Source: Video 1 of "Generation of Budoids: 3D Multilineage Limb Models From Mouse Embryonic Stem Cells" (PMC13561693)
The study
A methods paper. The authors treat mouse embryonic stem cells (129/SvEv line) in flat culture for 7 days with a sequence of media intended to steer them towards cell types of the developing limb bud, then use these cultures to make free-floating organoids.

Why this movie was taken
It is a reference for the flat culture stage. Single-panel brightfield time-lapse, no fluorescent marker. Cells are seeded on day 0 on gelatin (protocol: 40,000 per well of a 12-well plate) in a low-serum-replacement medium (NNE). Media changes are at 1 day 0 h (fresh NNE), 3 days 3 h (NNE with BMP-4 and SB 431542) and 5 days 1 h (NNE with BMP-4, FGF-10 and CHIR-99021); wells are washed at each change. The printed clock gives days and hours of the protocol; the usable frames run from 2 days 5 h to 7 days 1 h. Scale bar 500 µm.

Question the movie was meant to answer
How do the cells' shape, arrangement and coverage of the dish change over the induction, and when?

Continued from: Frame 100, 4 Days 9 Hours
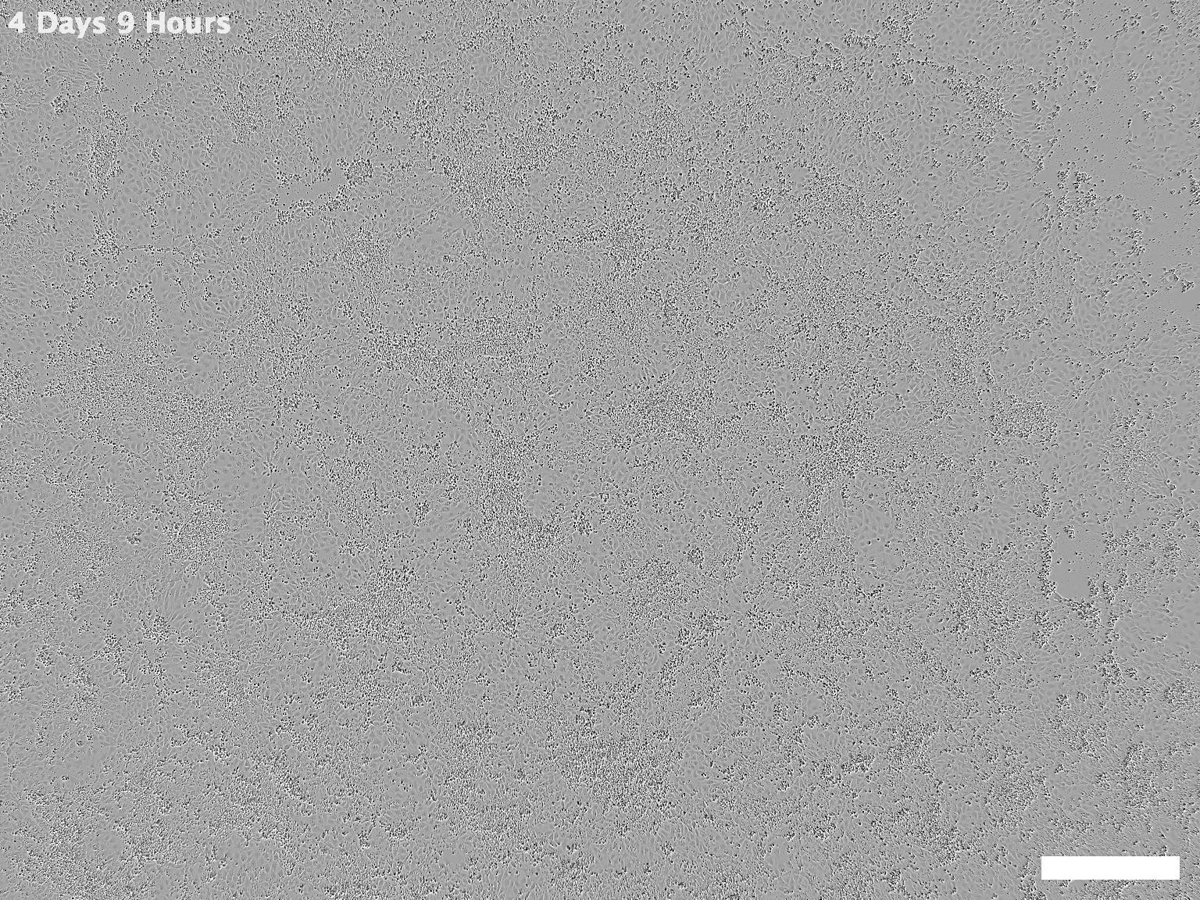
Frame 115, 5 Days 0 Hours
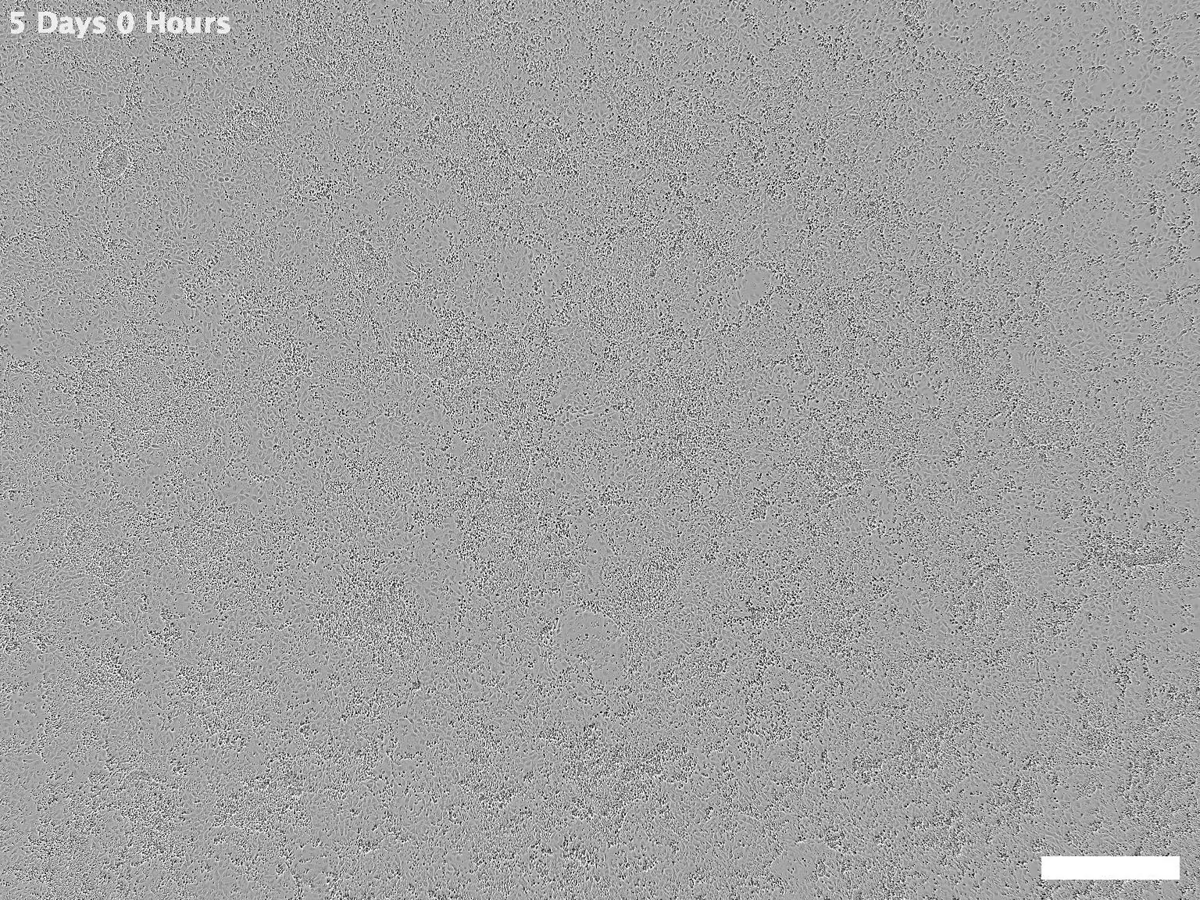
The cells have completed a confluent layer, and the population has shifted from closing gaps to packing and evening out. The large gap on the right shrinks to a small remnant by 4 days 12 h and seals soon after; rounded bodies gathered at its rims remain as a short ridge along the closure line. The upper-right opening is also covered by 5 days. Crowded patches then blend into their surroundings and the layer looks more finely grained. Continued division probably adds density instead of area, but much of the grain comes from rounded, dark bodies, which keep accumulating over the sheet and are probably loose or dying cells.

A few rounded, ring-bordered areas appear, notably in the upper left. They could be fluid-filled domes, which transporting epithelia form by pumping fluid beneath a sealed layer, but local crowding or small lifted areas are also possible.

About 45 h after the last medium change, the sheet has not retracted. This weakens fresh medium alone as the explanation and favours a BMP-4/SB 431542 effect, although a confluent sheet also has fewer free edges from which to retract.

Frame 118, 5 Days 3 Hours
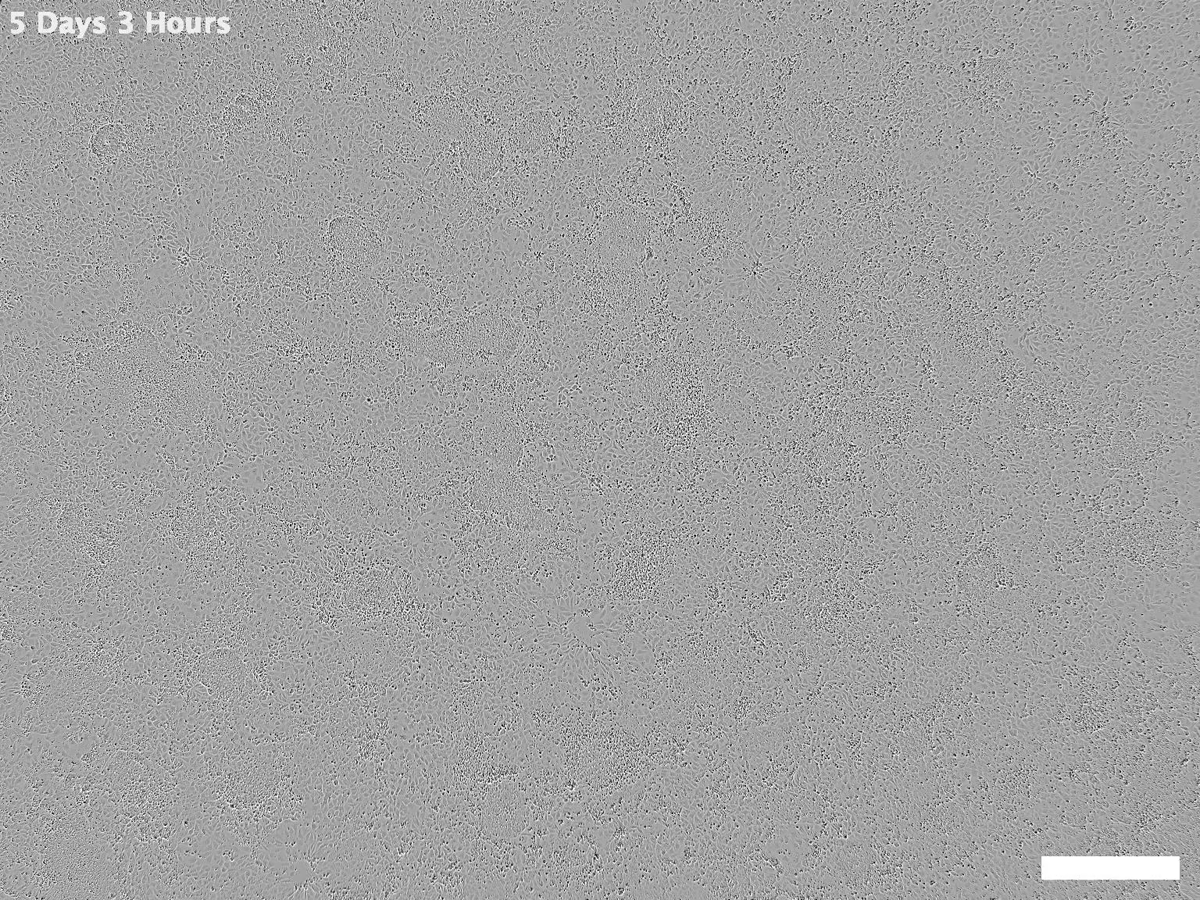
The layer mostly withstands the second wash, whereas the day 3 network lost whole cords, but it tears open at a few weak spots and heals them within hours. By 5 days 1 h many dark, rounded bodies are gone, exposing flat, polygonal cells beneath, and the ridge along the old closure line thins, then largely disperses by 3 h. The lost bodies were probably dead or loosely attached cells, while the sheet is held by substrate and cell-cell adhesion.

At least three smooth-edged holes, roughly 130 to 250 µm wide, expose bare gelatin dotted with loose bodies at 1 h. Two open where rounded, probably lifted or thin areas lay before, so the wash likely ruptured or peeled poorly attached patches. The smallest closes within an hour and the larger ones are nearly closed by 3 h, as neighbouring cells stretch into spokes that converge on the closing point. The central hole's edges advance at about 45 µm per hour, more than twice as fast as the large day 4 gap closed. Crawling, a contracting rim or relaxation of a sheet that recoiled when torn could each contribute. The upper-left ringed areas persist.

Two hours of FGF-10 and CHIR-99021 produce no other evident new cell arrangement.

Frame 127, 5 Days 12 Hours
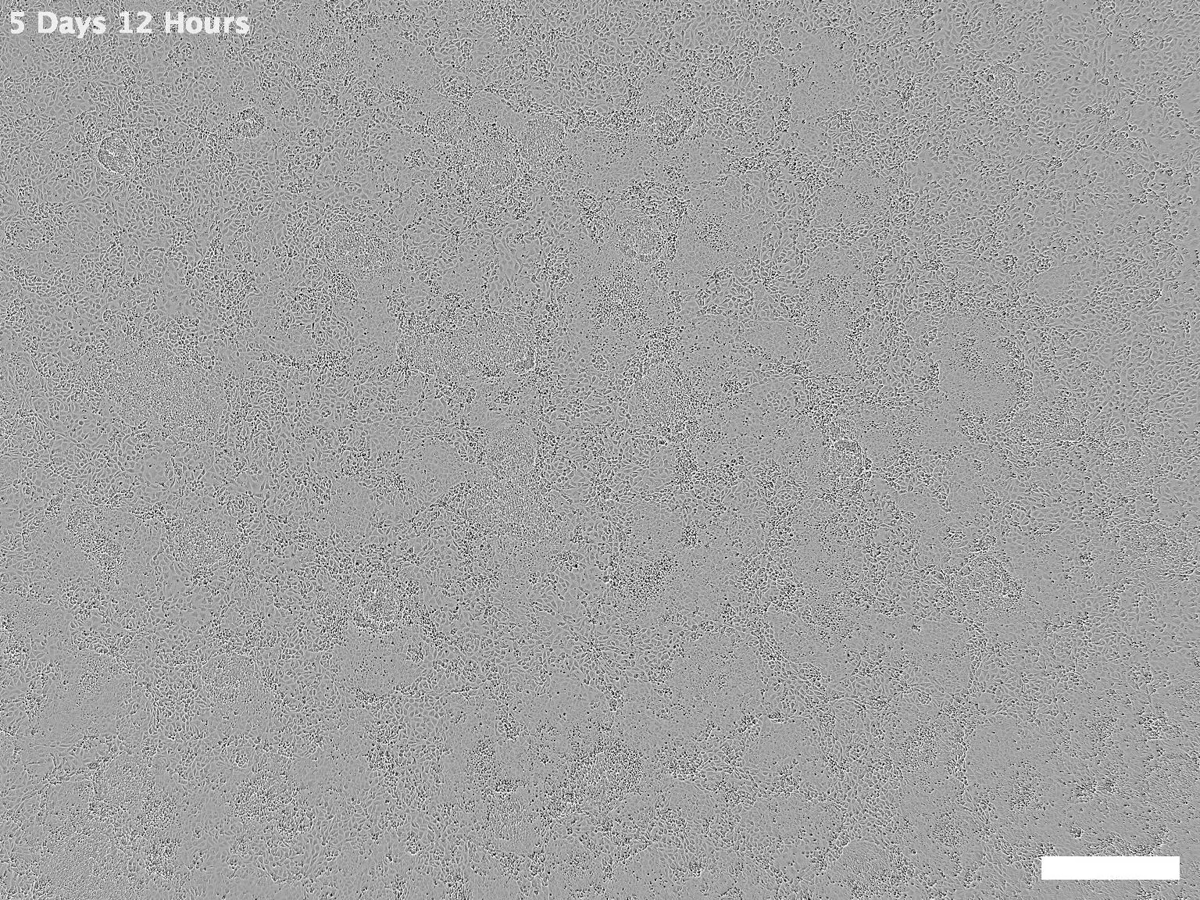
The confluent layer is becoming a mosaic: from about 5 days 6 h, smooth patches with only faint cell outlines emerge within the fairly even pavement, separated by bands of crowded, granular material. The pattern strengthens gradually through 12 h, and some patches keep their place for hours, unlike the holes torn at the wash, which closed quickly. Most lack a sharp rim and still show faint cells, so they are more likely thinly spread, tightly packed or slightly raised cells than bare gelatin.

Rounded bodies concentrate along the bands. Living cells may be crowding or being extruded there, or dead cells may be collecting in low ground between raised patches. Two upper-left rings become compact and sharply bounded, and similar ones emerge elsewhere, fitting small domes or local mounds.

This begins within hours of adding FGF-10 and CHIR-99021. Wnt activation can alter adhesion and promote mesenchymal behaviour, but rising density could also pattern the sheet; brightfield shows no clear mesenchymal conversion.

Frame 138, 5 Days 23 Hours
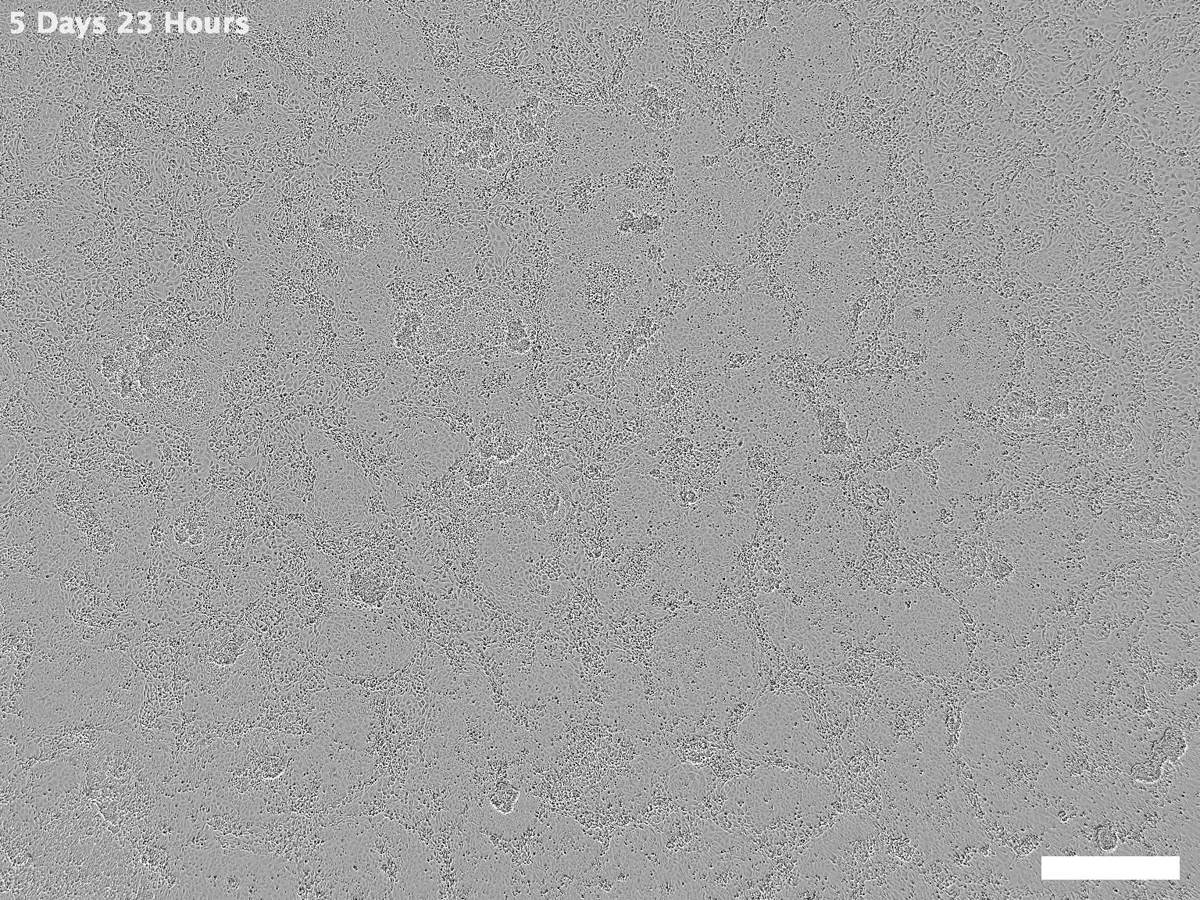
The layer is separating into smooth, tightly fitted domains and crowded bands, while local mounds contract into compact clumps. In the central and lower regions, the smooth patches become larger and rounder as the bands between them narrow into a network. Fine cellular texture persists inside the patches, so they are probably densely packed epithelial-like cells rather than bare gelatin. Differences in adhesion or cortical tension could sort cells this way. Alternatively, expanding patches could simply sweep loose and dying cells to their borders.

Several faint, rounded areas present at 12 h shrink into dense, bright-edged clumps, mostly between about 14 and 19 h, and most then persist. The upper-left rings also lose their clear outlines and become granular clusters. This weakens my fluid-filled dome reading: they were more likely cell mounds. In published day 7 cultures from this induction, cells build solid 3D domes with a mesoderm-like core (PMC12662206), and these clumps may be early ones, although brightfield cannot identify their cells. Contraction and cohesion probably compact them, as in the day 2 cords, but here the surrounding layer stays largely continuous. FGF-10/CHIR-99021 could promote this sorting; crowding remains a rival.

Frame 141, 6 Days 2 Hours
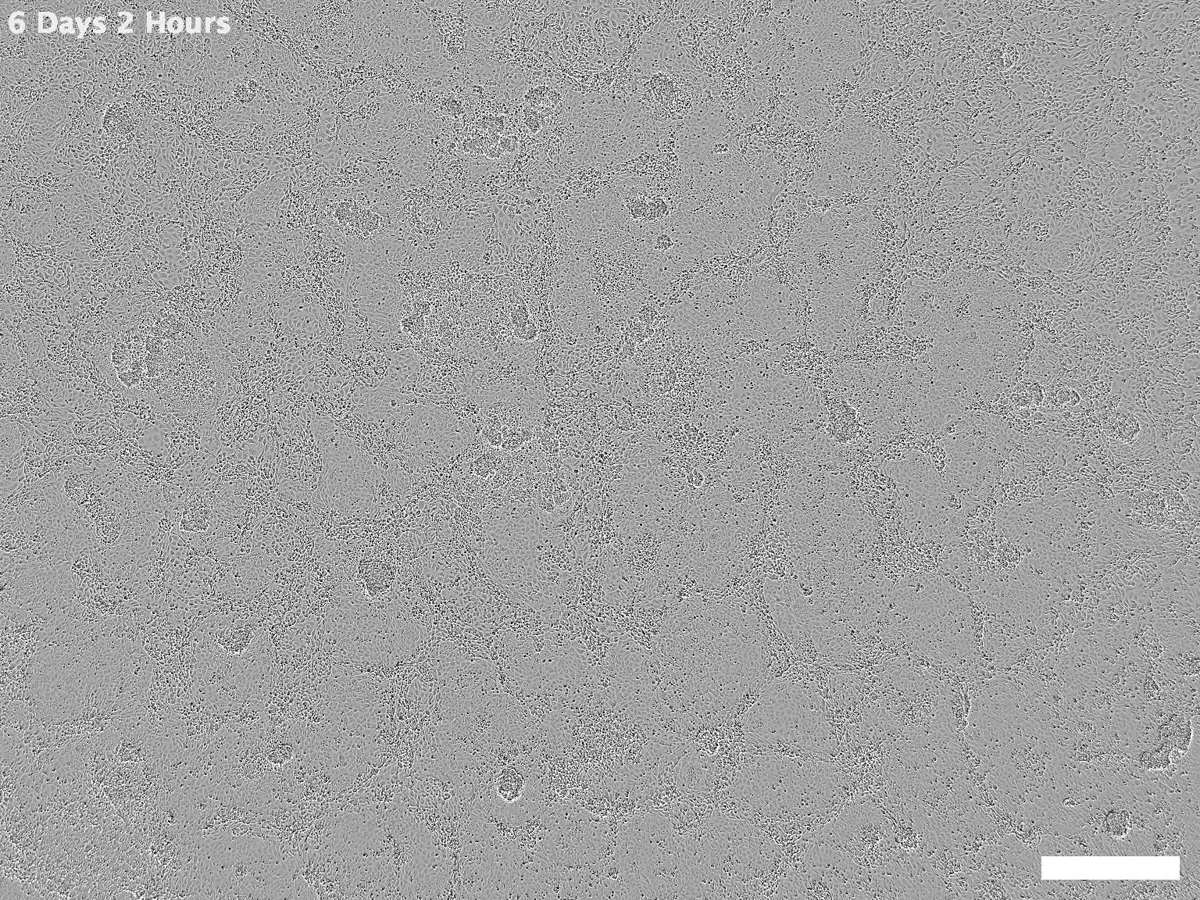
The layer keeps sorting, slowly: epithelial-like domains begin to join where the crowded bands between them break, while the clumps round up. In the lower central region, part of a long band thins within the first hour or so and then leaves separate crowded patches, with polygonal cells now continuous across its former path. The cells there were probably pulled toward neighbouring patches or incorporated into the pavement, though loose bodies could simply have drifted away. Most other bands hold their layout, so they are probably anchored living cells with debris on top rather than swept debris alone. Streaks of elongated cells along some bands and their junctions fit tension, but could also be an early mesenchymal-like population.

Several clumps, notably the upper-left one, a group on the right and one at the lower right, gain smoother, rounder outlines. Strong cohesion and cortical contraction would minimise their surface this way, supporting compacting mounds. Twenty-five hours after FGF-10/CHIR-99021, the sheet still shows no general retraction.

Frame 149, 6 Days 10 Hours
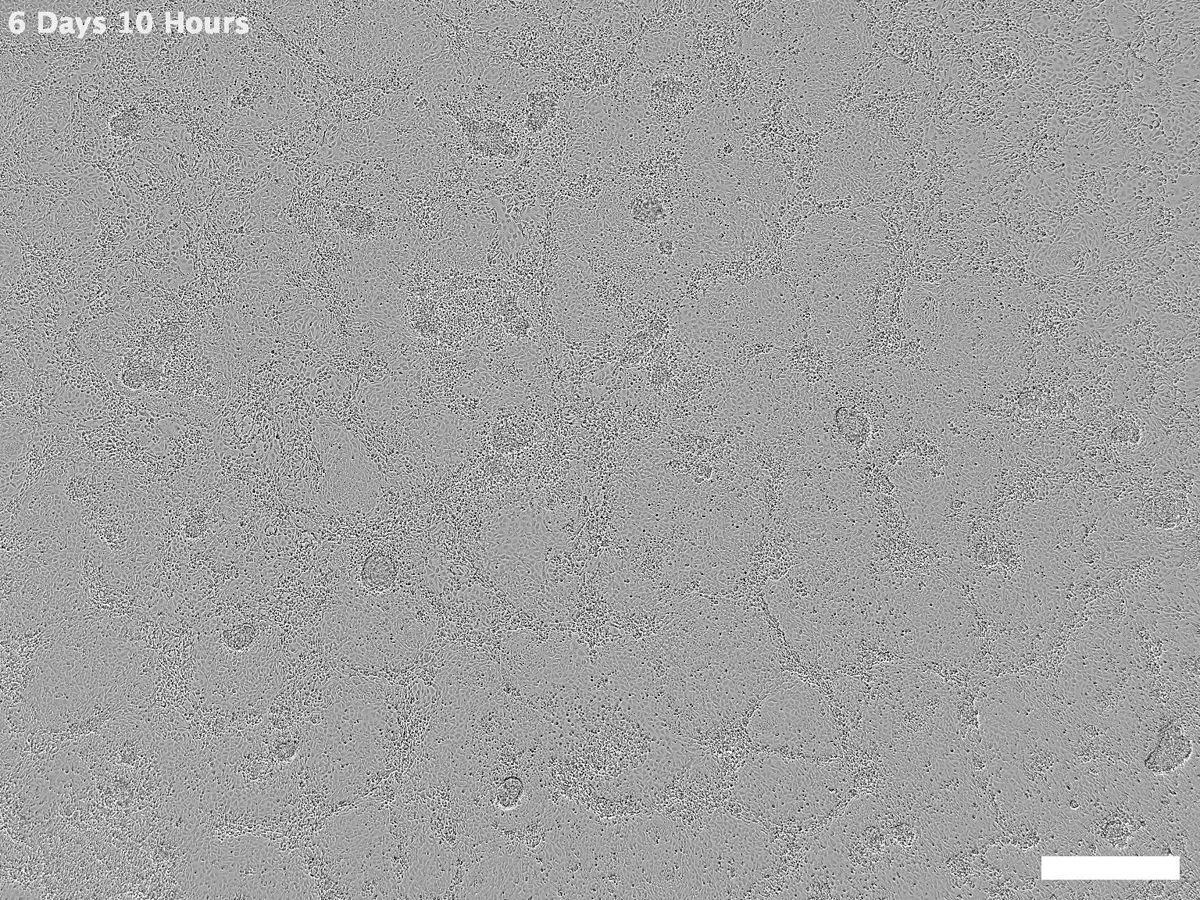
The mounds are now following different paths while the surrounding mosaic largely holds. Some keep compacting. In the upper centre, several separate lobes draw together into one dense clump beside a smaller neighbour, and a lower-left mound gradually gains a smooth, nearly circular border. Strong cell-cell adhesion and surface tension would drive both fusion and rounding. The sharper rim could mean an outer epithelial-like layer is forming: in published day 7 cultures from this induction, TP63-positive cells cover a core of mesoderm-like cells in each dome (PMC12662206). Brightfield alone cannot show either layer here.

Other mounds, including the right-hand group and the small one at the lower right, lose their crisp outlines and become granular patches, so the rounding seen at 2 h was not lasting in every mound. Their cells may be spreading back into the sheet, shedding or dying, although loose bodies collecting around them or a change in height could also hide their rims.

Most crowded bands persist between polygonal domains, with streams of elongated cells still visible at the left. This favours anchored cells under tension; a mesenchymal identity remains unproven.

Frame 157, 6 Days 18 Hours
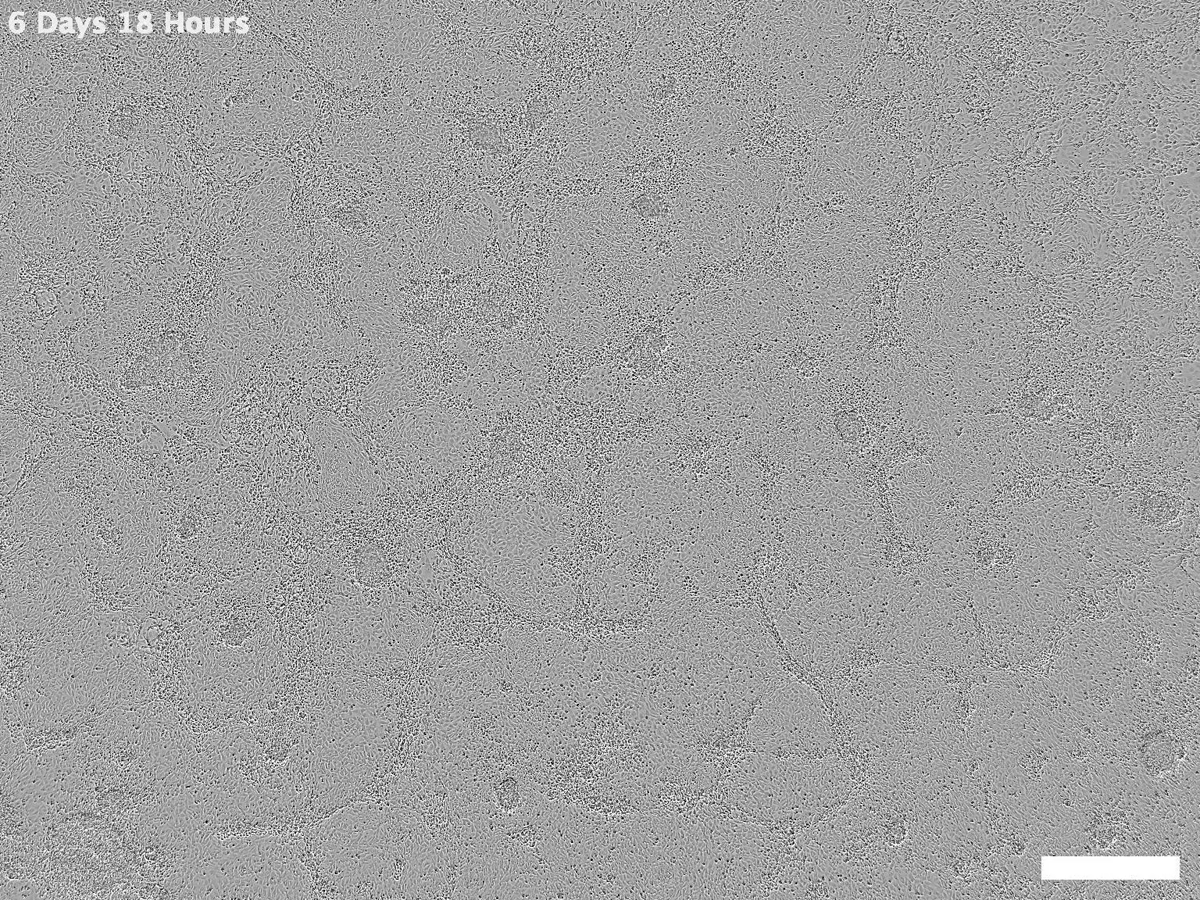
The mounds look softer against the sheet. Most lose their sharp rims over these eight hours, including the nearly circular lower-left one, which broadens slightly by about 13 to 14 h and by 18 h is a granular patch with little border. Compact clumps in the upper centre fade similarly, but the mound right of centre still keeps an outline. Some may be flattening, as adhesion to the surrounding layer wins over their own surface tension. Loose, rounded bodies collecting on and around them could instead mask rims that are still there, and brightfield cannot separate the two. The surrounding cells stay as finely resolved as before, so general loss of focus is unlikely, though tall mounds could still leave the focal plane. A fading rim therefore does not show that an outer epithelial-like layer has been lost.

The bands mostly keep their layout. A few fade into pavement, while the long diagonal one in the lower right narrows into a taut cord, consistent with tension along anchored cells.

About 41 h after the last medium change, the layer has not retracted, weakening exhausted medium alone as the cause of the day 2 collapse, though confluence also resists retraction.

